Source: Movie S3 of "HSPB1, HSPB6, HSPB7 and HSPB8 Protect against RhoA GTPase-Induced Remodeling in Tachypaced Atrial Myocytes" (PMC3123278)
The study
The authors use HL-1 cells, a line derived from adult mouse atria, as a culture model of atrial tachycardia. They overexpress each of the ten human small heat shock proteins (HSPB1 to HSPB10) one at a time and test what each does to calcium signals in cells paced at a fast rate.

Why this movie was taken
It is the HSPB1 member of the set. Cells were transfected with HSPB1 and field-stimulated at 4 Hz (20 ms pulses) for 8 hours; companion movies show cells paced at 1 Hz or 4 Hz without an added HSPB. Cells were loaded with the calcium dye Fluo-4-AM (green, brighter when calcium rises). According to the methods, live recording was done during 1 Hz stimulation at 37°C, on a spinning-disc (Nipkow) confocal with a 40x objective. Single panel, 200 frames; the caption gives 2 ms between images, but no clock or scale bar is visible in the frames supplied.

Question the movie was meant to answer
What do the calcium signals look like in HSPB1-overexpressing myocytes after 8 hours of 4 Hz pacing, in which cells, and how large and regular are any changes?

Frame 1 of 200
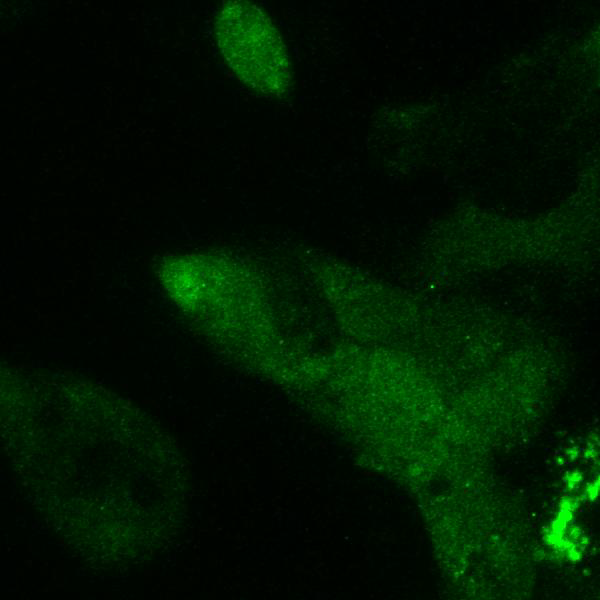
These are HL-1 atrial myocytes, a cluster of closely apposed cells with several separate neighbours, loaded with Fluo-4 to report cytosolic calcium. In a working atrial myocyte, each stimulus depolarises the membrane and opens L-type channels, and the entering calcium triggers ryanodine receptors to release far more from the sarcoplasmic reticulum. SERCA and the sodium-calcium exchanger then clear it. Sustained fast pacing is known to weaken this cycle in atrial cells, partly through loss of L-type current and calpain-driven damage. HSPB1, a chaperone that also stabilises actin, might protect it; the test is whether these cells still produce large, regular transients after 8 hours at 4 Hz.

Most cells now hold a low, diffuse signal, with no wave or release front, so they are probably between beats, though one frame cannot establish a baseline. The small oval cell and one tip of the cluster are brighter, from higher calcium, more dye or greater thickness; Fluo-4 intensity alone cannot separate these. Dark patches inside cells are probably vacuoles or organelles excluding dye. The intensely bright, clumped material at the cluster's edge looks like a dying cell or sequestered dye. HSPB1 itself is unlabelled, so transfected cells cannot be identified.

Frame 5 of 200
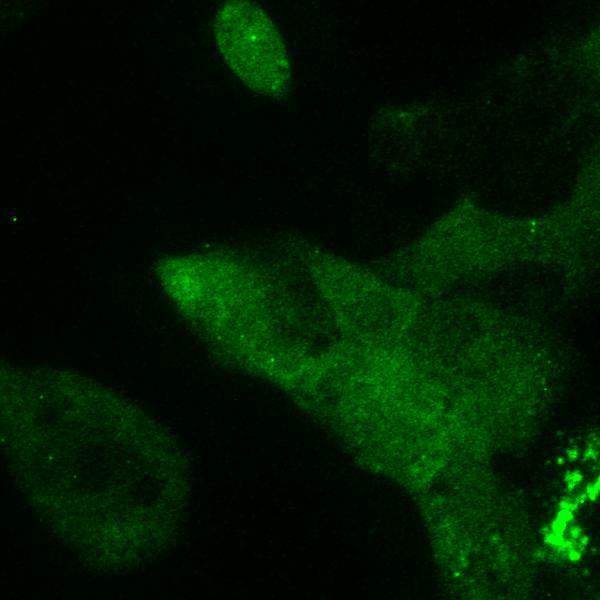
The myocytes appear to be starting a calcium transient. Through frame 4 they only flicker around rest, then in frame 5 Fluo-4 rises in the wedge-shaped cell, the cluster's core, the neighbour reaching toward it and, more weakly, in the large separate cell. Onset in the same frame in a cell with no visible contact fits the field stimulus better than a wave passing from cell to cell. The start is not perfectly uniform, however: the lobe of the cluster beside the clumped material and its trailing extension have not yet risen.

The rise favours thin peripheral cytoplasm, and the wedge-shaped cell brightens around a rounded region that is probably its nucleus. In atrial myocytes with few T-tubules, L-type channels trigger release first beneath the surface membrane (PMC8063103), while nuclear calcium follows by diffusion. That could explain the pattern, although a contraction or focus shift could also sharpen the edges.

The oval cell and the clumped material barely change, so the oval cell's brightness is not part of this response. The increase is modest, and its peak is not yet established.

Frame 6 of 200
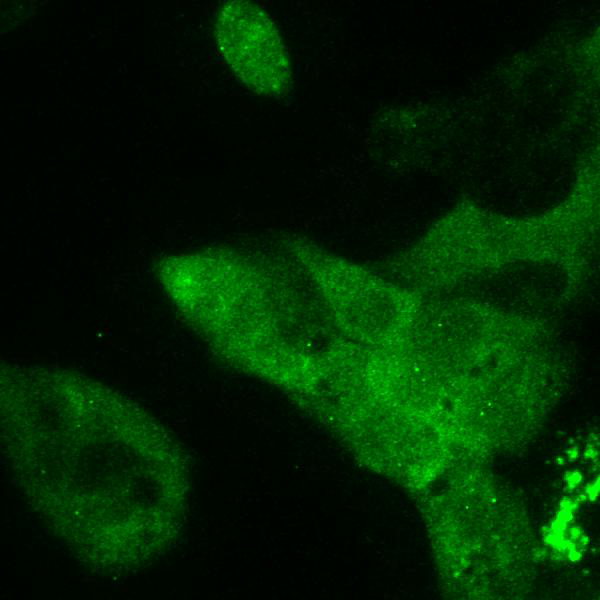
The calcium transient is still rising: release from the sarcoplasmic reticulum is outpacing removal by SERCA and the exchanger. Fluo-4 brightens again throughout the cluster, in the attached neighbour and, now strongly, in the large separate cell. The lobe and trailing extension that were flat at frame 5 have joined, about one frame behind the wedge-shaped cell, and the very dim cell beyond the neighbour brightens too. A second step in the same direction makes this a real response rather than flicker, and its spread across unconnected cells again fits the field stimulus, with small differences in delay between cells.

The cluster's interior fills in, so release has probably recruited deeper stores. The rounded region in the wedge-shaped cell stays dimmer than the cytoplasm around it, as expected if nuclear calcium lags, though different dye behaviour in the nucleus could contribute. Small dark vacuole-like patches stand out because they do not share the rise.

The oval cell changes no more than the illumination flicker, and the clumped material gives no clear response. Peak and regularity remain unknown.

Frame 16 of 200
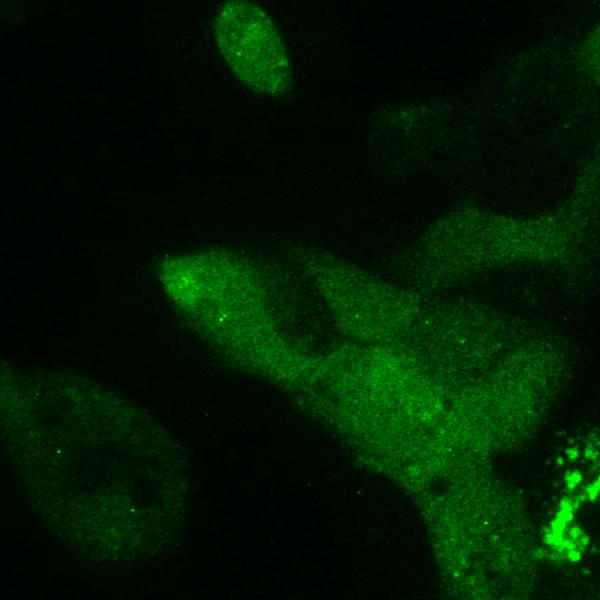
The myocytes are now clearing the transient: SERCA pumping calcium back into the sarcoplasmic reticulum, with help from the sodium-calcium exchanger, now outweighs release. Fluo-4 peaks around frames 6–8, then declines over several frames, so the fall is slower than the rise, as expected when brief release is followed by pumping. The large separate cell dims early, while the cluster's core stays bright longer, perhaps because of differing clearance, dye load or thickness.

The wedge-shaped cell supports the nuclear-lag idea. Its rounded region, darker than the cytoplasm at first, fills in by about frame 11 and stays visible as the tapering tip fades, consistent with calcium entering and leaving the nucleus by diffusion. The attached neighbour also keeps a brighter body as its thin extensions fade, although thickness could contribute.

At 2 ms per image this decay would take only about 20 ms, implausibly fast for HL-1 cells, so the true interval is probably longer. The oval cell still shows no clear transient. Regularity needs another beat.

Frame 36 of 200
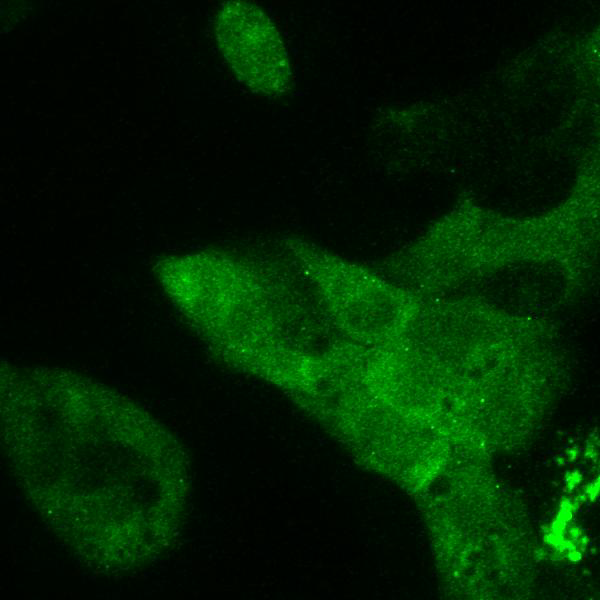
The myocytes fire a second calcium transient. SERCA and the exchanger returned the large separate cell to its floor by about frame 18, but were still lowering calcium in the cluster until about frame 33. Fluo-4 starts up again at frame 35 and by frame 36 has jumped throughout the cluster, in the attached neighbour and in the large separate cell. As on the first beat, the cluster's lobe and trailing extension start about one frame after the wedge-shaped cell. The same cells respond together again to within a frame, as expected if the field stimulus triggers them. In these cells, release and reuptake clearly still work after 8 hours at 4 Hz.

In the wedge-shaped cell, cytoplasm rings a dimmer nucleus that had been nearly indistinguishable from it during the decline. This repeat strengthens the nuclear-lag reading. Bright bands within the cluster may mark stronger local release or thicker cytoplasm.

Onsets lie about 30 frames apart. If each follows one 1 Hz stimulus, frames are roughly 33 ms apart; 2 ms would imply an implausible 17 beats per second. The large cell then clears within about half a second, while the cluster's core uses most of the cycle. The oval cell remains unresponsive. Two beats cannot establish regularity, or credit HSPB1.

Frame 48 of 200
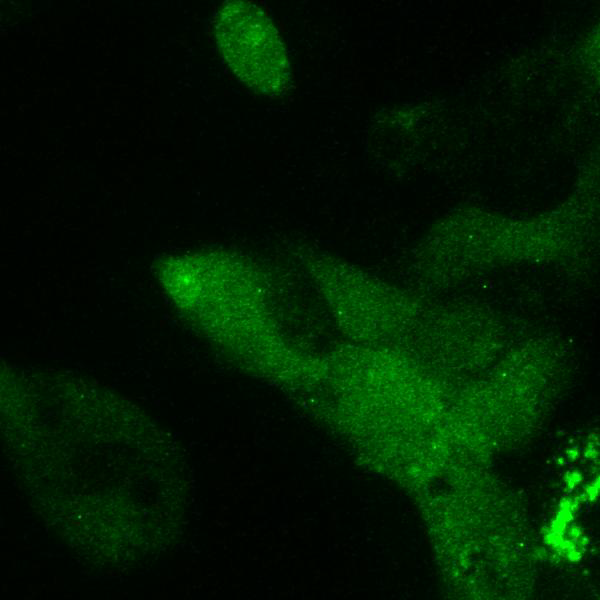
The myocytes complete the release phase of their second beat and move into clearance. Fluo-4 peaks around frame 38, then falls gradually as SERCA and the exchanger outpace release. The order repeats that of the first beat: the large separate cell and the attached neighbour's thin edges dim early, while the cluster's core remains bright at frame 48. This consistency suggests cell-specific differences in clearance or geometry rather than chance.

The wedge-shaped cell's nucleus fills in by about frame 40, after the surrounding cytoplasm has brightened, again fitting delayed nuclear entry. The cluster's bright bands fade and its core becomes a smoother, rounded glow, possibly because nuclei there also retain calcium longer.

The cluster also relaxes. Small dark patches that shifted sideways during the upstroke drift back toward their resting places, some leaving the optical section, and a cleft reopens between adjoining cells by about frame 44. This is probably shortening being undone as calcium leaves the myofilaments, so some local brightness changes may not be calcium. The oval cell still shows no transient.

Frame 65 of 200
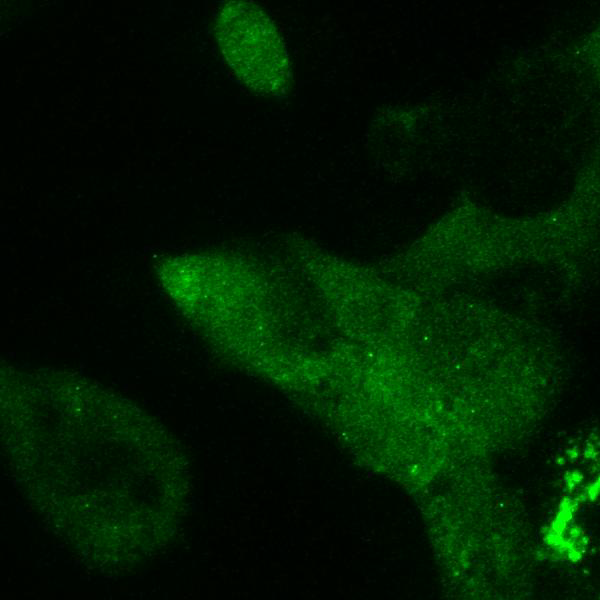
The myocytes finish clearing their second transient and begin a third. SERCA and the exchanger lower calcium gradually to about frame 62 in the cluster, although the large separate cell reached its floor long before. By frame 65, Fluo-4 rises again in the wedge-shaped cell, the cluster's core, the attached neighbour and slightly in the large separate cell; the cluster's lobe and trailing extension again hang back. A third joint onset, again about 30 frames after the last, fits every stimulus capturing these cells so far, with no sign of skipped beats; this rise is too early to compare peak sizes.

In the wedge-shaped cell, cytoplasm again rings a dimmer nucleus, another repeat of the nuclear lag.

The cluster also changes shape abruptly: the cleft and smooth core, stable through the decline, give way to a granular interior with small dark patches, while the neighbour's edge sharpens into a point. This probably reflects contraction beginning to shift the optical section as calcium activates the myofilaments. The oval cell stays silent.

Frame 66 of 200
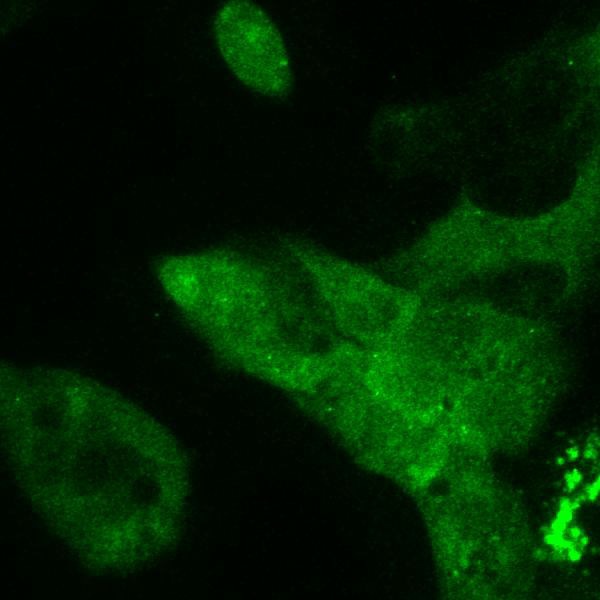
The myocytes are in the steep upstroke of their third transient, with sarcoplasmic reticulum release still outrunning SERCA and the exchanger. In one frame Fluo-4 rises across the cluster, now including its lobe and trailing extension, in the attached neighbour and most steeply in the large separate cell. No wave passes from one separate cell to another, so the field stimulus has captured all three a third time.

Calcium fills the cytoplasm first: in the wedge-shaped cell a brighter rim surrounds a still-dim nucleus. The large separate cell brightens around rounded vacuole-like patches and a broad dim centre. That centre is dim at rest too and rises in step with the cytoplasm around it, so it is probably a thin or dye-poor region, not a nucleus. The cluster's bright bands return in roughly the places they occupied on beat two, suggesting fixed differences in store density or thickness.

The cleft between the cluster's thin region and adjoining lobe closes, probably through contraction, whereas the narrow gap below the wedge-shaped cell stays much as it was at rest and is probably a border between cells. The oval cell shows no matching rise, and this beat's peak is not yet established.

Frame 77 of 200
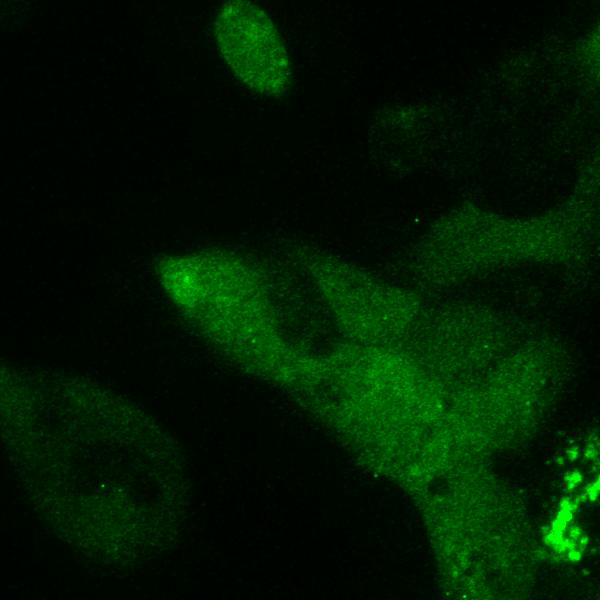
The myocytes complete their third release and pass into clearance, with SERCA and the exchanger again outpacing release. Fluo-4 peaks near frame 68, about 30 frames after the previous peak, so peak timing is regular over three beats; peak size needs measured traces.

The large separate cell again dims first, already falling by frame 70, while the cluster's core is still well above its surroundings at frame 77. This repeated order favours a stable difference between cells, perhaps in pump activity, dye load or thickness, over random variation.

In the wedge-shaped cell, the dim nucleus blends into the cytoplasm by about frame 71, after the upstroke, again fitting delayed nuclear calcium entry.

As calcium falls, the cluster's granular interior smooths and the neighbour's point blunts, as relaxation would predict. The narrow gap below the wedge-shaped cell persists, so it is probably a cell border rather than a marker of contraction. The oval cell stays silent.

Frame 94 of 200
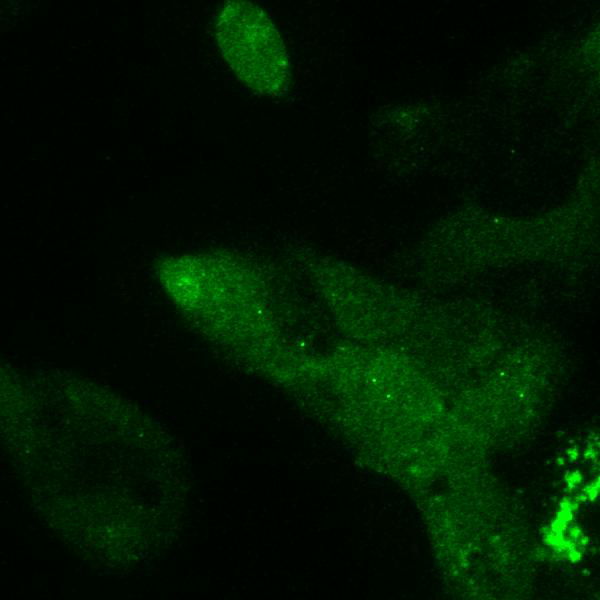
The myocytes spend this interval emptying calcium from the cytosol, with SERCA and the exchanger working against little visible new release. Fluo-4 declines gradually in the cluster and attached neighbour, while the large separate cell, already low at frame 77, changes little. No second rise interrupts the decline, so these cells show no obvious extra beat or spontaneous wave between stimuli. The isolated bright specks change place from frame to frame and also occur outside cells, so they are probably detector noise rather than calcium sparks.

Within the cluster, rounded areas remain slightly brighter than their surroundings at frame 94. They may be nuclei losing calcium slowly, although thickness or local dye load would look similar.

The cells hold nearly the same outline, and the main dark patch and cell borders stay put, consistent with relaxed myofilaments. If the roughly 30-frame rhythm holds, the next release is due almost immediately. The oval cell remains silent.

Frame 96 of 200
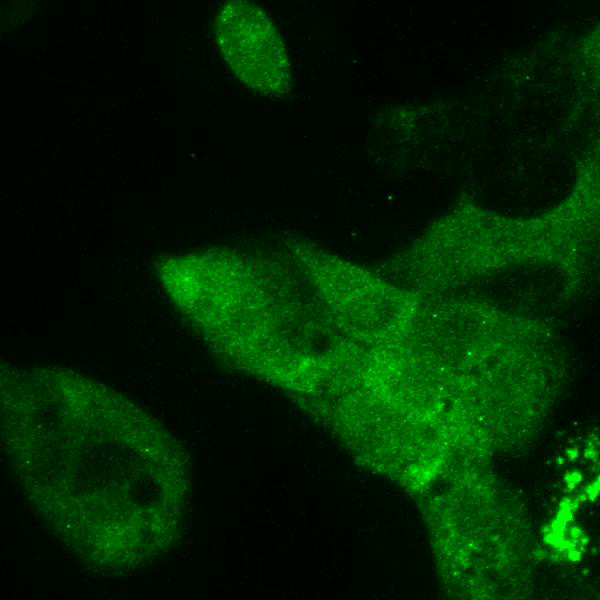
The myocytes fire a fourth calcium transient on schedule: release from the sarcoplasmic reticulum again overtakes SERCA and the exchanger. Fluo-4 rises in the cluster and attached neighbour at frame 95 and further at frame 96. Onsets near frames 5, 35, 65 and 95 make the rhythm regular to about a frame, with no dropped beat in four. The field stimulus sets that timing, so it shows reliable capture rather than normal transient size.

The large separate cell looks faint at frame 95 only because its dye signal is low. It starts in the same frame as the cluster's core, then makes about three quarters of its rise in the single step to 96, faster than any other cell. The true laggards are the cluster's lobe and trailing extension, flat at 95 and rising at 96 as on every beat so far. That delay of about one frame may reflect slower excitation or conduction there.

By frame 96 the wedge-shaped cell's cytoplasm fills to its thin tip and rings a dimmer nucleus. The cluster's bright bands and granular texture also return, probably with contraction. The oval cell stays silent.

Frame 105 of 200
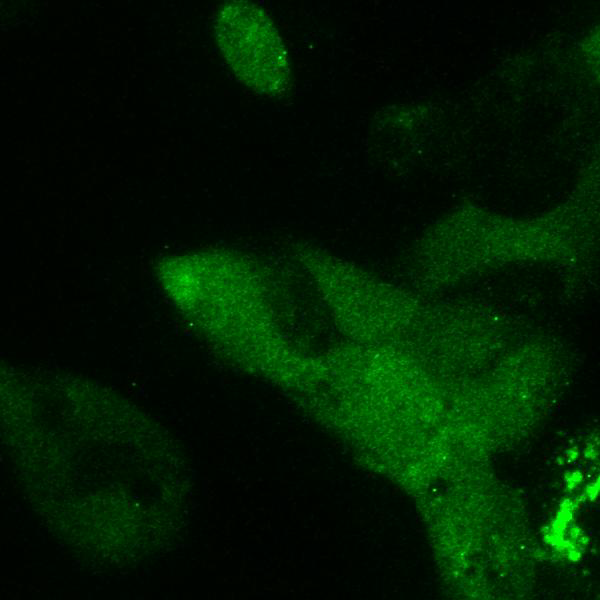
The myocytes complete their fourth release and pass into clearance, with SERCA and the exchanger again outpacing release. Fluo-4 peaks around frames 97–99, about 30 frames after the previous peak, then declines gradually. The large separate cell is already dim by frame 101, while the cluster's core stays bright to frame 103 and is only fading at 105. That order has now held for four beats, so it probably reflects a fixed property of each cell.

Nuclear filling is easy to follow on this beat. The wedge-shaped cell's nucleus is still dimmer than its cytoplasm at frame 97, nearly matches it at 99 and is indistinguishable by 101, as delayed diffusion through nuclear pores would predict. The core's rounded glow emerges as the brighter surrounding bands fade, so it may be another nucleus lagging behind its cytoplasm.

As calcium falls, the granular interior smooths, the cleft in the cluster returns and the dark area beside the wedge-shaped cell sharpens, probably through relaxation. The oval cell stays silent.

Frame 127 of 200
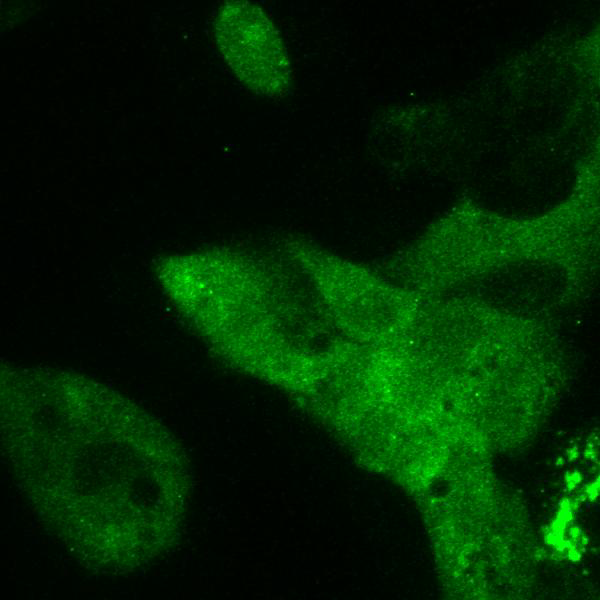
The myocytes finish clearing their fourth transient and fire a fifth on schedule. SERCA and the exchanger lower calcium slowly and without interruption to about frame 123. The large separate cell is near its floor by frame 109, whereas the cluster and attached neighbour keep dimming. By frame 127 Fluo-4 has risen in all three, so release again overtakes removal. This fits an onset near 125, five captured beats with no obvious extra release between them.

Relative to rest, thin and peripheral cytoplasm gains most. The wedge-shaped cell brightens around a still-dim nucleus, the large cell brightens most toward its rim, and the thin region beside the wedge-shaped cell fills in to match the thicker lobe next to it.

In the cluster's core, a bright band now crosses part of the former rounded glow. The band follows the cytoplasm's fast time course, whereas rounded areas beside it rise and clear more slowly, as nuclei would. The glow therefore probably combines lagging nuclei with thicker cytoplasm, and contraction shifting the optical section may contribute. The oval cell stays silent.

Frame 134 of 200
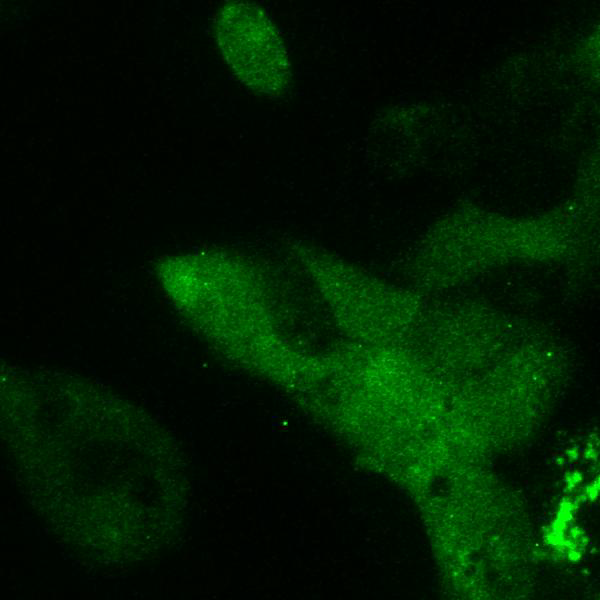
The myocytes complete their fifth release and turn to clearance, with SERCA and the exchanger again removing calcium faster than it is released. Fluo-4 peaks near frames 127–128, about 30 frames after the fourth peak, so peak timing stays regular, though equal amplitude would need measured traces.

The regions that gained most on the upstroke now lose signal first. The large separate cell is clearly dimmer by frame 131, the attached neighbour's thin edges fade, and by frame 134 the thin region beside the wedge-shaped cell is again darker than the lobe next to it. Thin cytoplasm has more surface membrane per volume, which could speed both calcium entry and extrusion by the exchanger. However, cell thickness and contraction shifting the optical section could produce a similar pattern.

The wedge-shaped cell's nucleus, still dim at frame 128, blends with its cytoplasm by about 131, repeating the nuclear lag. The cluster's core remains brightest, and the oval cell stays silent.

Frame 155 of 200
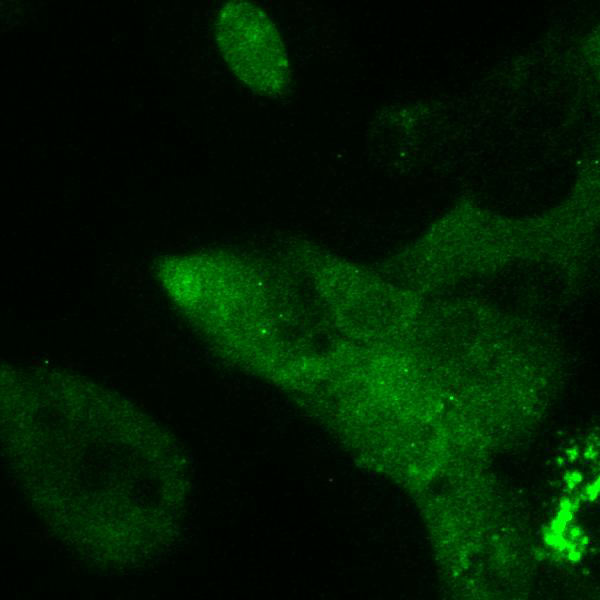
The myocytes finish clearing their fifth transient and begin a sixth. SERCA and the exchanger lower calcium smoothly to about frame 151, with no extra release interrupting the decline. By frame 155 Fluo-4 has risen in the wedge-shaped cell, the attached neighbour, the cluster's thin margins and, modestly, the large separate cell. This fits an onset near frame 155, again about 30 frames after the last, so pacing has captured all six beats so far.

Cytoplasm again rings a dim nucleus in the wedge-shaped cell. A second, fainter rounded area stays dim in the thin region beside it as its surroundings brighten. This may be another nucleus lagging, which would make that region a separate flat cell.

The cleft between this region and the adjoining lobe, clearer during the decline, closes as calcium rises, and the neighbour's edge sharpens to a point, both probably from contraction. The oval cell stays silent.

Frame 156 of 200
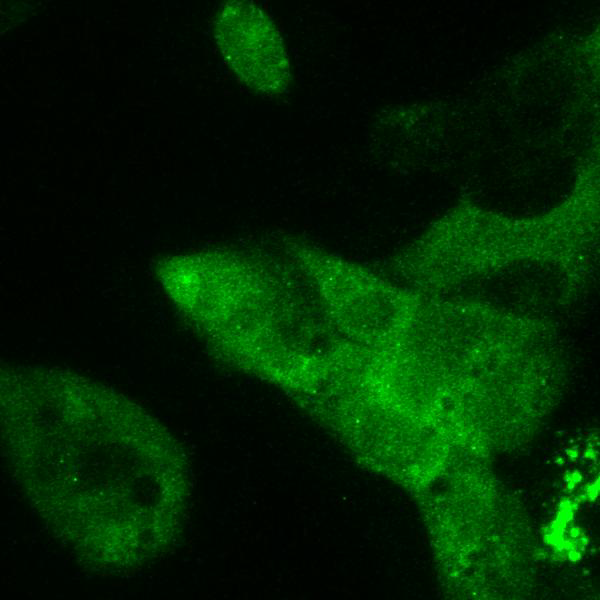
The myocytes are in the steep part of their sixth upstroke, with sarcoplasmic reticulum release far outrunning SERCA and the exchanger. In one frame, probably about 33 ms, Fluo-4 rises throughout the cluster, in the attached neighbour and most steeply in the large separate cell, which goes from about a quarter of its rise at 155 to nearly all of it. That cell therefore starts with the others but releases faster. The cluster's lobe and trailing extension, flat at 155, join now, the same one-frame delay as on earlier beats.

The wedge-shaped cell's cytoplasm brightens to its thin tip and rings a sharply dimmer nucleus. The rounded area in the thin region beside it is also dimmer than its surroundings, by about a fifth, which supports a second nucleus and a separate flat cell. The large cell fills around vacuole-like patches that do not share the rise.

The cluster's core glow narrows into a bright diagonal band, again probably mixing calcium release with thicker cytoplasm or contraction. The oval cell stays silent, and this beat's peak is not yet established.

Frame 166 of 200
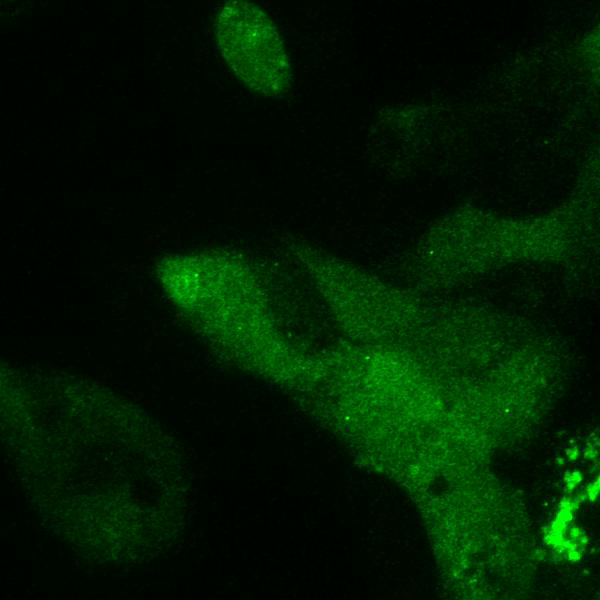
The myocytes complete their sixth release and move into clearance, with SERCA and the exchanger again removing calcium faster than it is released. Fluo-4 is highest near frames 156–158, about 30 frames after the fifth peak, and then falls smoothly with no extra release. The large separate cell is already dimmer by frame 158, while the cluster's core stays bright beyond 161, so the order of decline has held for six beats.

In the wedge-shaped cell, the nucleus is still about a fifth dimmer than its cytoplasm at frame 159 and matches it only by about 162–163, while the thin tip fades by 166, again fitting delayed nuclear exchange. The rounded area beside it catches up at about the same time, by 161, then outlasts its surroundings, as a second nucleus would. The core's diagonal band broadens back into a rounded glow as its surroundings dim.

The dark area beside the wedge-shaped cell, blurred through the upstroke, regains a sharp edge by about frame 161, when calcium has begun to fall. The neighbour's point blunts by 166. Both are consistent with relaxation. The oval cell stays silent.

